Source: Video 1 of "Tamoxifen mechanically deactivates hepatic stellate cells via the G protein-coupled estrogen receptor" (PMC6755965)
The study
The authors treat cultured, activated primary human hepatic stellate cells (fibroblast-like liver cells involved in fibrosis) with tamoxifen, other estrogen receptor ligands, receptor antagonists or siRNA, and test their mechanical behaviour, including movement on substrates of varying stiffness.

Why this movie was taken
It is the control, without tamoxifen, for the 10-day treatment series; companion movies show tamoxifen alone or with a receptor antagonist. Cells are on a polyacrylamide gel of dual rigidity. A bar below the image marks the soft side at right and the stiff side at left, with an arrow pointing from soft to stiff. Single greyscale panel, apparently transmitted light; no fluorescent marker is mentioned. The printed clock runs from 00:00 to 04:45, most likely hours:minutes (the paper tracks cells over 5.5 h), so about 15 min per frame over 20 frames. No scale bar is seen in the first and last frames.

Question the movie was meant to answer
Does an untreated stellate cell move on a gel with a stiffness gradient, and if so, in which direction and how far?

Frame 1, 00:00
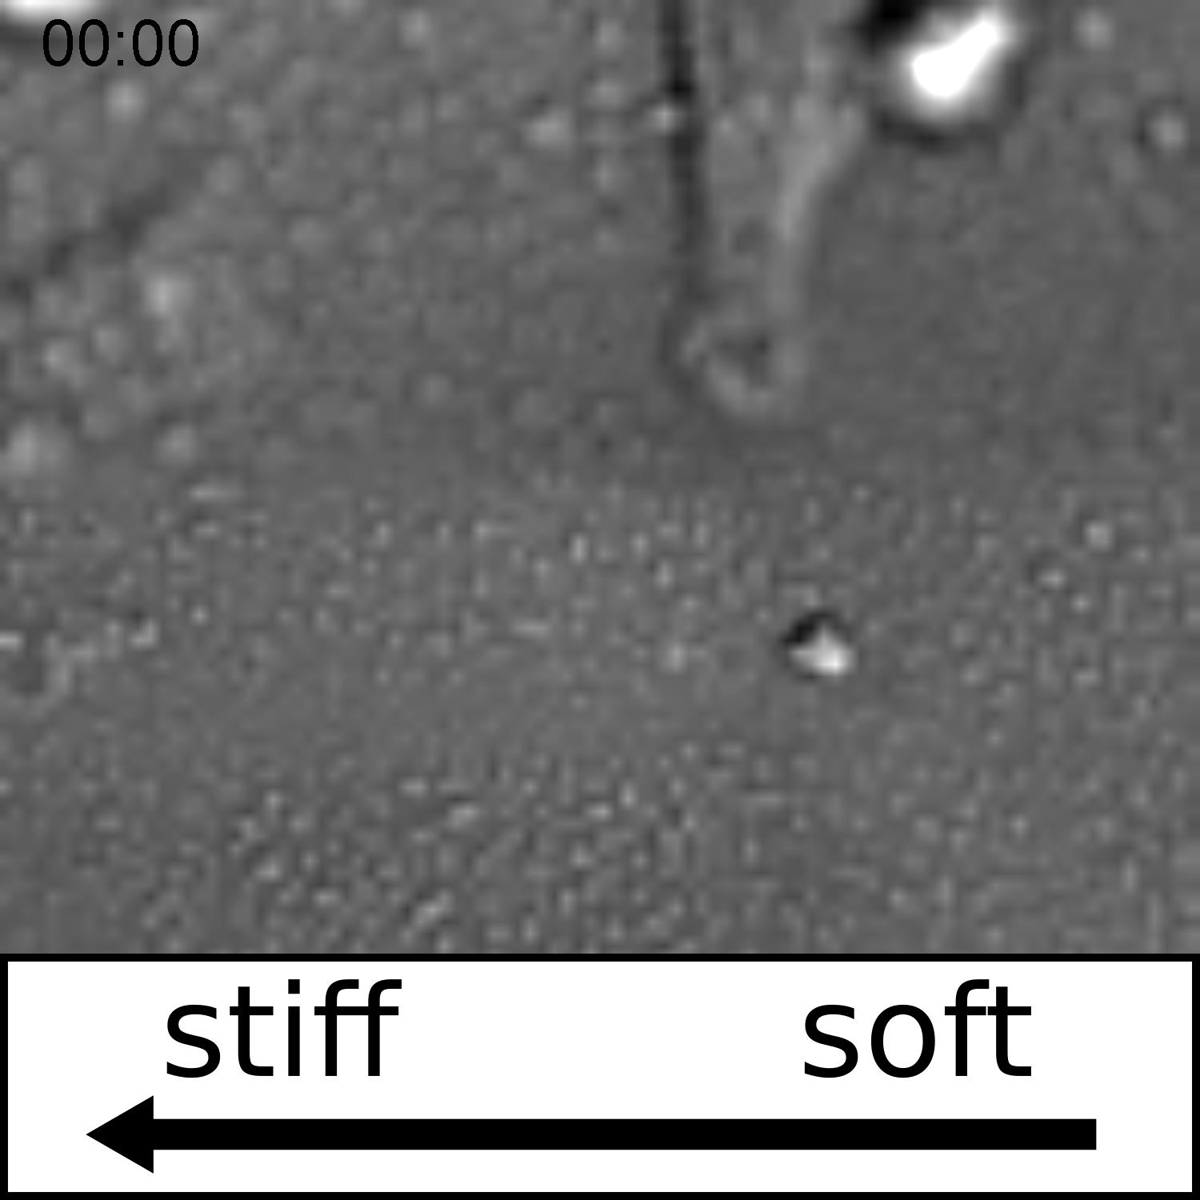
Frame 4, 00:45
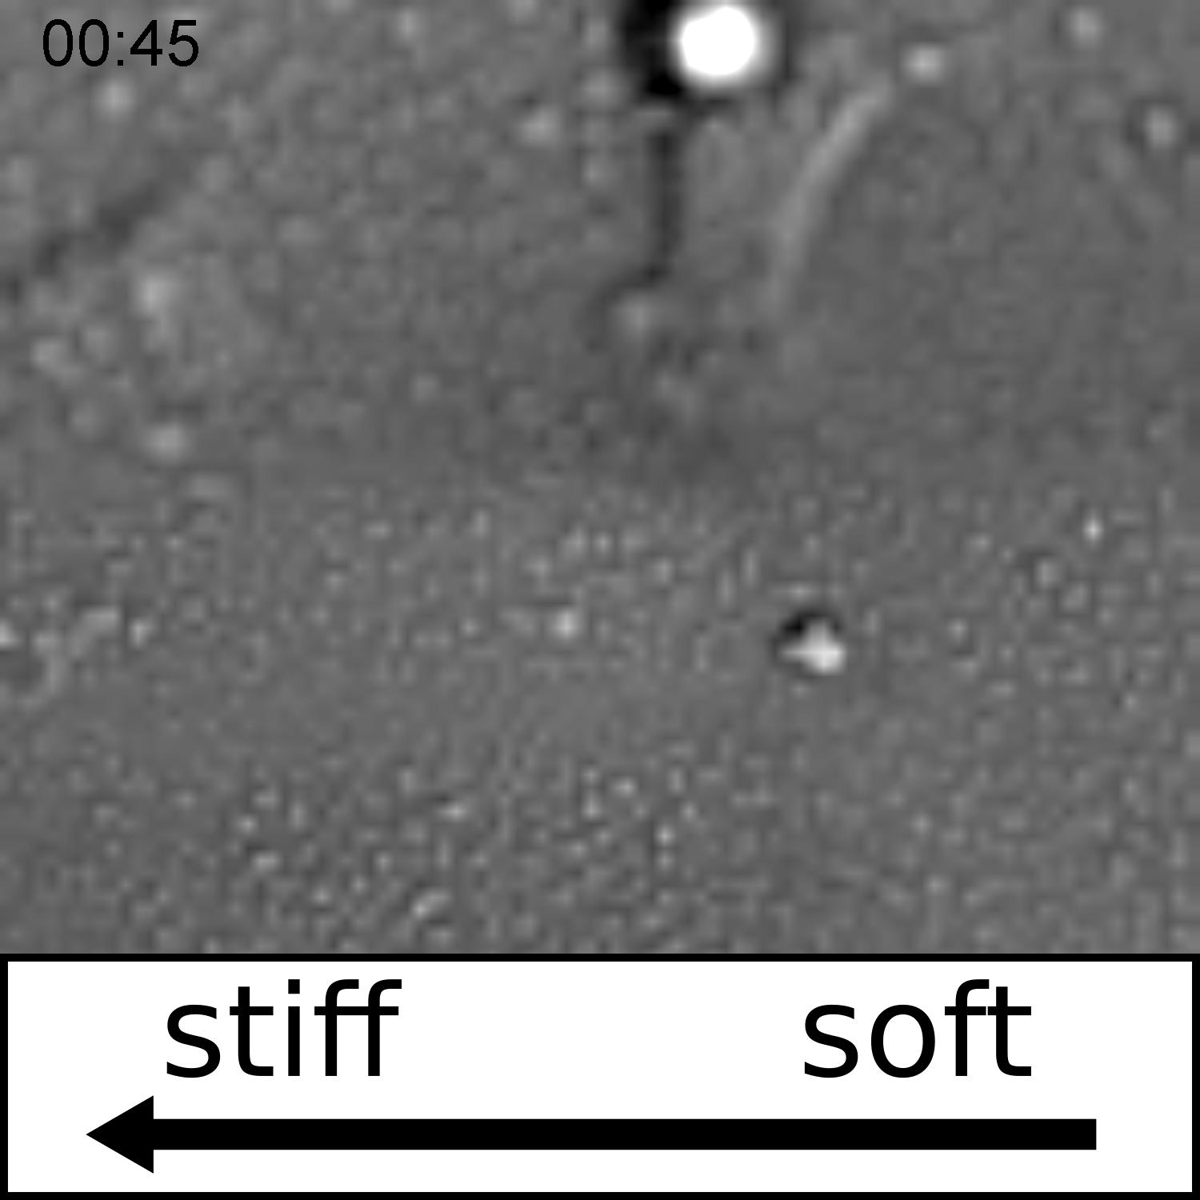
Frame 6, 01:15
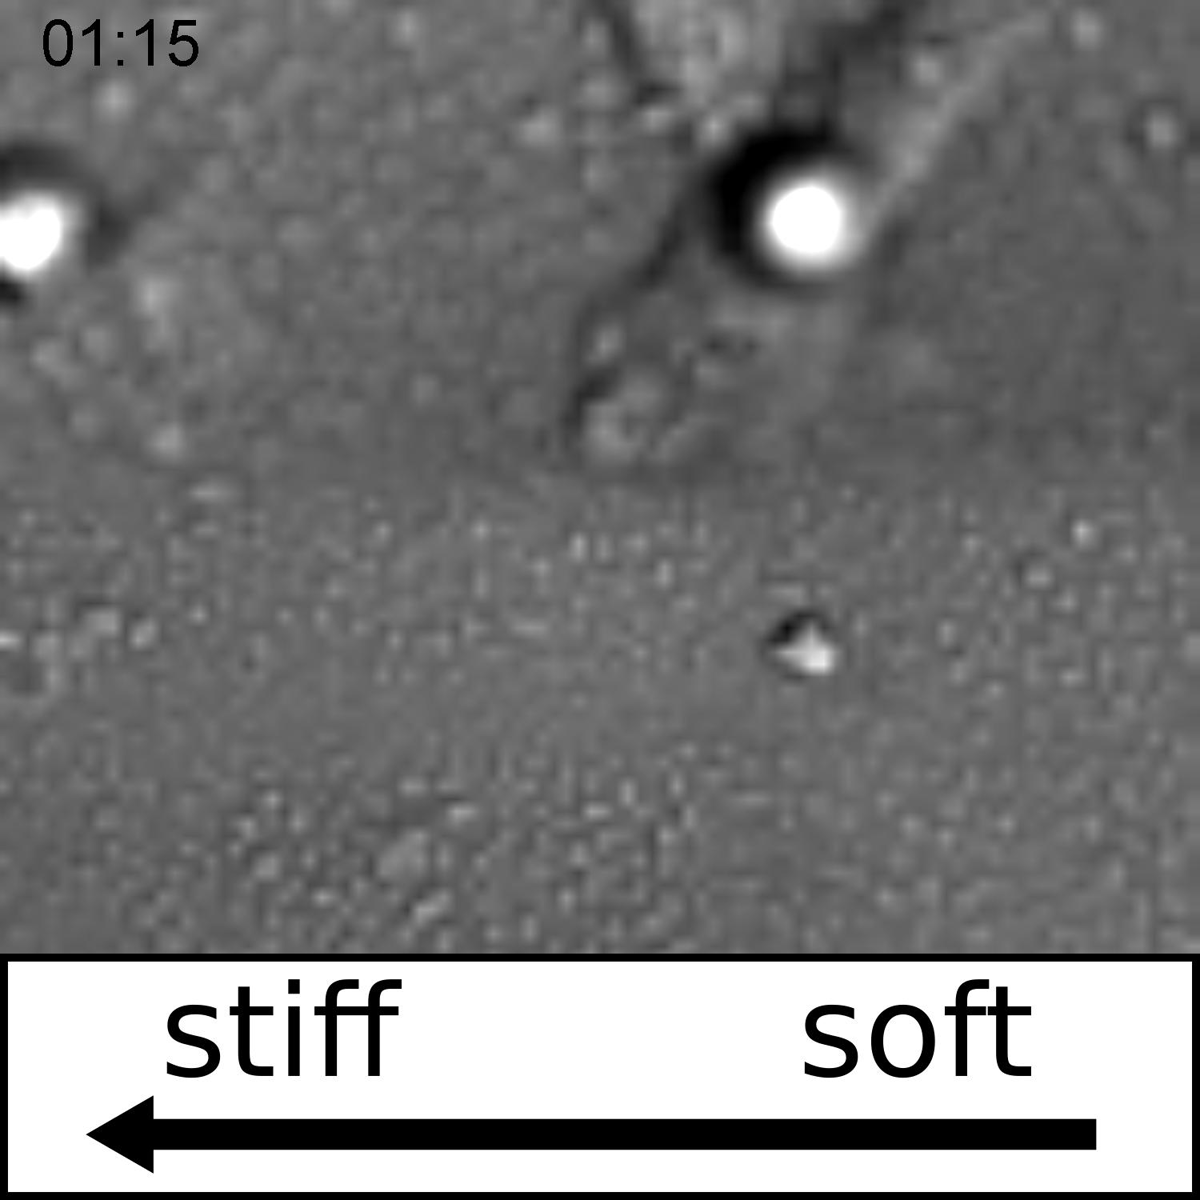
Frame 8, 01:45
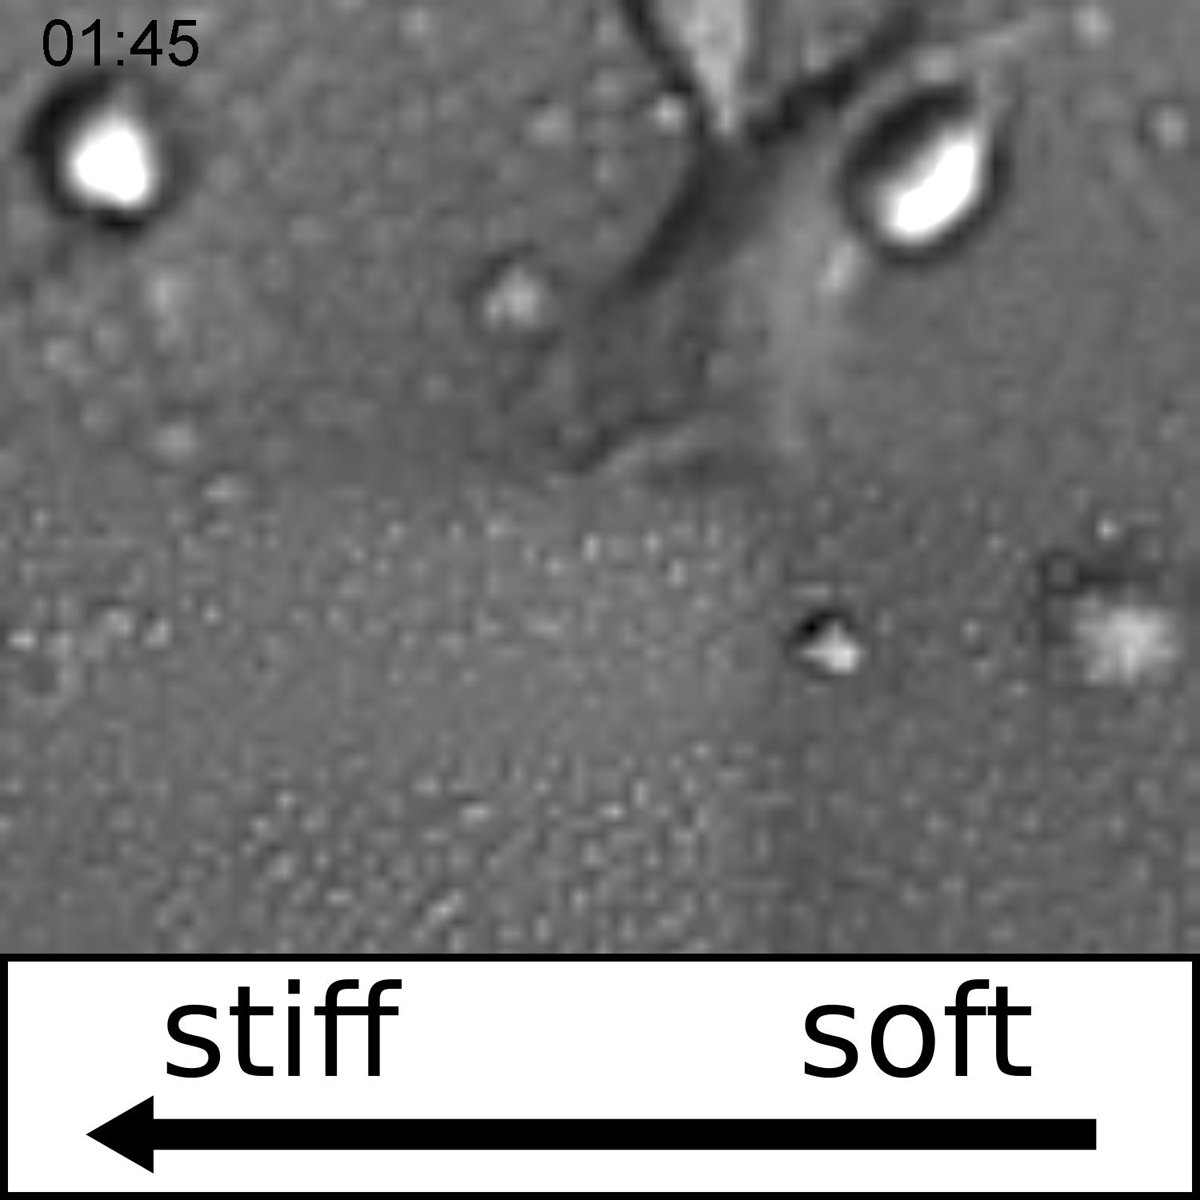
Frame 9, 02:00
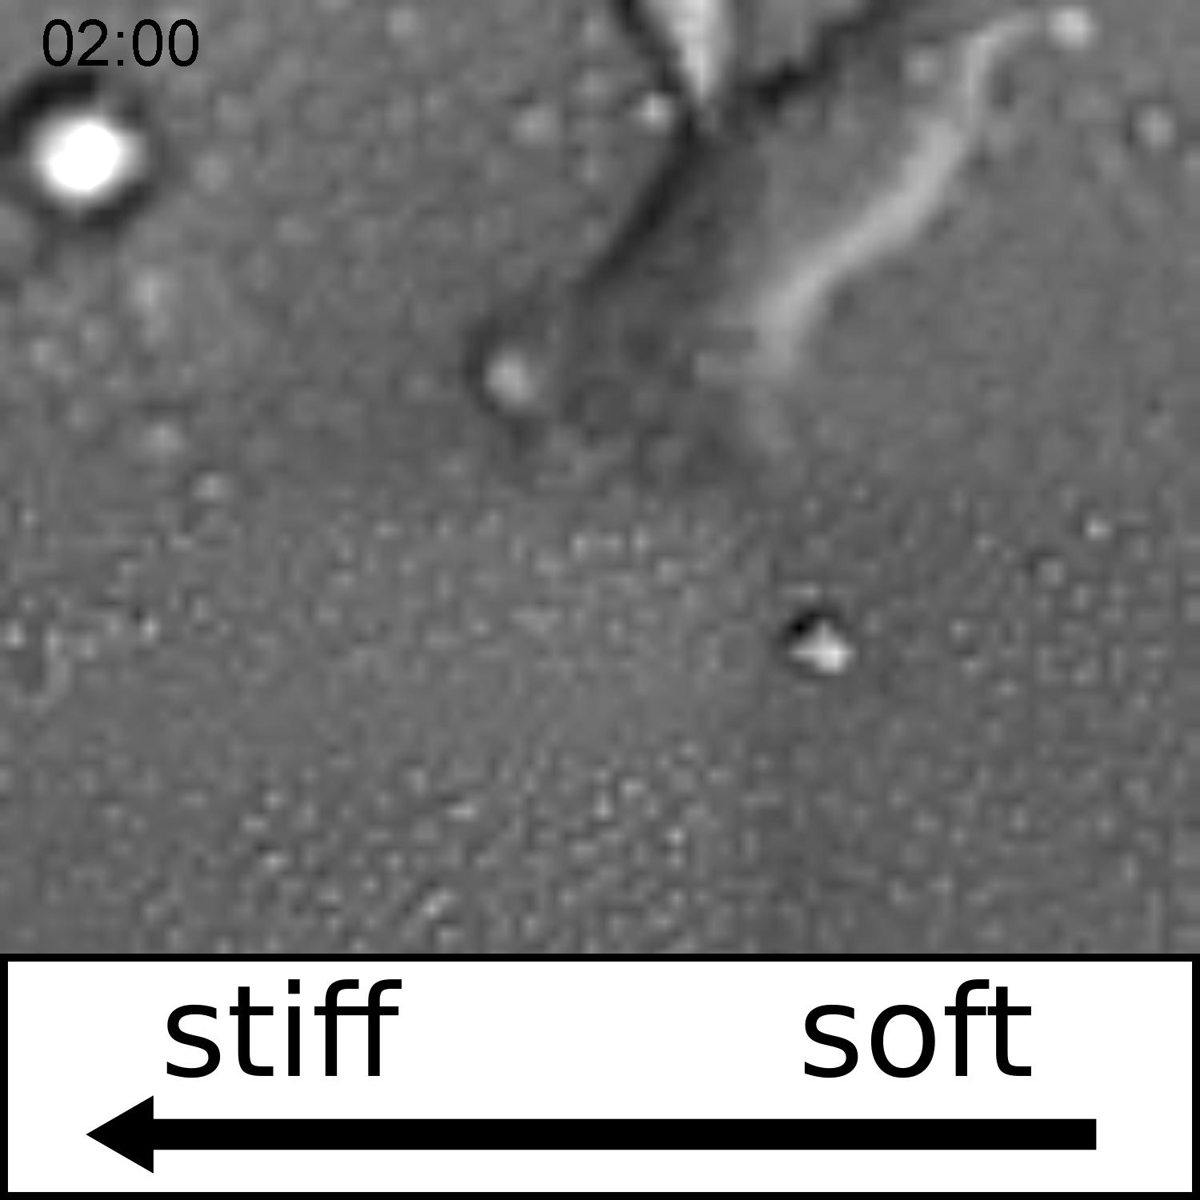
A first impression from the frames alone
The cell may be heading for a pre-existing structure on the stiff side (flat neighbour, matrix track or gel crease). Seen: a faint oblique dark line and a nearby cluster of granules lie on the stiff side from the first frame and keep roughly the same place. The advancing front enters this region at 04:30. At 04:45 the cell's long margin appears continuous with the line. The earlier notes do not mention it. Known: mesenchymal cells follow ridges, matrix tracks and contacts, and neighbours can strain a gel. Inference: stiffness, topography or a thin neighbour could each have guided the last part of the path. The structure's stillness favours a crease or track over a living cell. It could also explain the faint final front, because cell edge and line are hard to separate.

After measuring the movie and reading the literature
Migrating liver cell displaces something already on gel
In one film, a faint line and a bright grain lay still on the gel for about four hours until a crawling liver cell arrived, when the near end of the line and the grain shifted towards it; nothing shows that they guided the cell.

This is one encounter by one cell in one film. What the structure is, and whether it affected the cell's path, could not be tested.

A stellate cell scored as migrating towards stiffness may also meet things lying on the gel. The first reader saw a dark oblique line and a granular patch on the stiff side, reached at the end. The structure is real. Line, granules and nearby gel share stage jitter of up to 17 px, while debris in another region of the mosaic jitters differently. The line keeps its slope and depth for 18 frames (correlation 0.95).

It is probably not a living neighbour. The patch correlates at 0.84-0.92 over nearly four hours, while a flat living cell in Video 5 falls to 0.56-0.67 in five frames. The margin is not clean: the patch's five-frame range, 0.74-0.99, overlaps a quiet living cell in Video 3.

The new point is the arrival. Over seven earlier steps the line moved at most 2 px. Between 04:15 and 04:30 its near end moved 11 px right and 7 px down, towards the cell; the shift fell to zero at the far end, and a bright granule moved 27 px down. Reference gel stayed within 1 px. I read this as a pliable residue displaced by the cell, about 55%. Three measurements go against a simple pull: one step earlier line and granule moved slightly away, a granule at the line's tip moved the other way with poor match, and the last frame gives contradictory matches. A crease, a flat neighbour, or cover by the cell edge remain possible. At 04:45 the old track is no longer dark, and a band continuous with the cell margin lies below it.

Guidance is not supported. The cell does not travel along the line (rough), and in 2 of 2 other migrating cells, Videos 4 and 5, no such line is visible ahead. In this cell the patch and the stiff side lie in the same direction, so the cues are confounded.

The paper plots displacement, speed and tracks; the passages read mention no surface structures, and the boundary was located with beads. The nearest opened paper shows cancer cells following and erasing fibroblast tracks; topography at a stiffness boundary has been checked elsewhere. What is left is one unlabelled example, a caution about this film and no evidence against the group result. Membrane and fibronectin staining, a wider field and later frames would decide it.

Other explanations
1) Gel crease, scratch or casting defect (about 20%). For: still for 4 h; gels in Videos 4 and 5 show fine oblique striae. Against: in frame 19 the line shifts up to 11 px while granule E and reference gel stay within about 2 px, which is hard for a mark in the gel, although very local gel strain is not excluded.
2) Living, very flat neighbour retracting or pulled (about 10%). For: cell-like relief, change on contact. Against: more static than the flat living cell in Video 5; but its 0.74-0.99 range overlaps the quiet cell in Video 3, so not excluded.
3) Overlap only: the structure stays and the cell edge or a thin lamella hides it (about 15%). For: frame-20 band is continuous with the cell margin; frame-20 matches are contradictory. Against: in frame 19 the line keeps its form (match 0.90-0.99) and its shift grades smoothly to zero.
4) Optical mark or codec block: rejected by shared jitter. The rectangular brightness steps are separate display or stitching effects.
5) Guidance of the cell by the structure: about 10%, a separate claim that could accompany 1, 2 or the best explanation.

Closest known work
NEAREST: PMC10431708 (opened, passages): fibroblasts leave membrane tracks that stay for days; cancer cells adhere to, follow and erase them. Same: a persistent residue met and changed by a migrating cell. Differs: labelled tracks, cancer cells, following shown. Left as new: only one unlabelled example, beside a stellate cell on a stiffness-gradient gel, without following.
PMC5451433 (opened, passages): same laboratory and dual-rigidity method, pancreatic stellate cells; no pre-existing structure discussed in the passages read.
PMC10739161 (opened, passages): fibroblasts at an elasticity boundary whose topography was checked and found smooth; a control not found in the source passages.
Not opened, abstracts only: PMC8956187 (self-made contact guidance by fibre remodelling), PMC4361054 (fibroblasts orient to fibre edges). No searched result described this encounter on a durotaxis gel.

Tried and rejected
Whole-frame registration failed because regions of the mosaic jitter independently; local matching was used. One template overlapped the clock and was discarded. The automatic oriented-line search in Videos 4 and 5 was invalid (borders and clock dominated); absence there is by eye, checked at stretched contrast for Videos 2, 4 and 5. Cell segmentation merged background granules, so centroids are rough. Frame-20 displacement is unusable. Pixel size is unknown, so no µm are given. The living-texture controls differ in contrast and magnification.

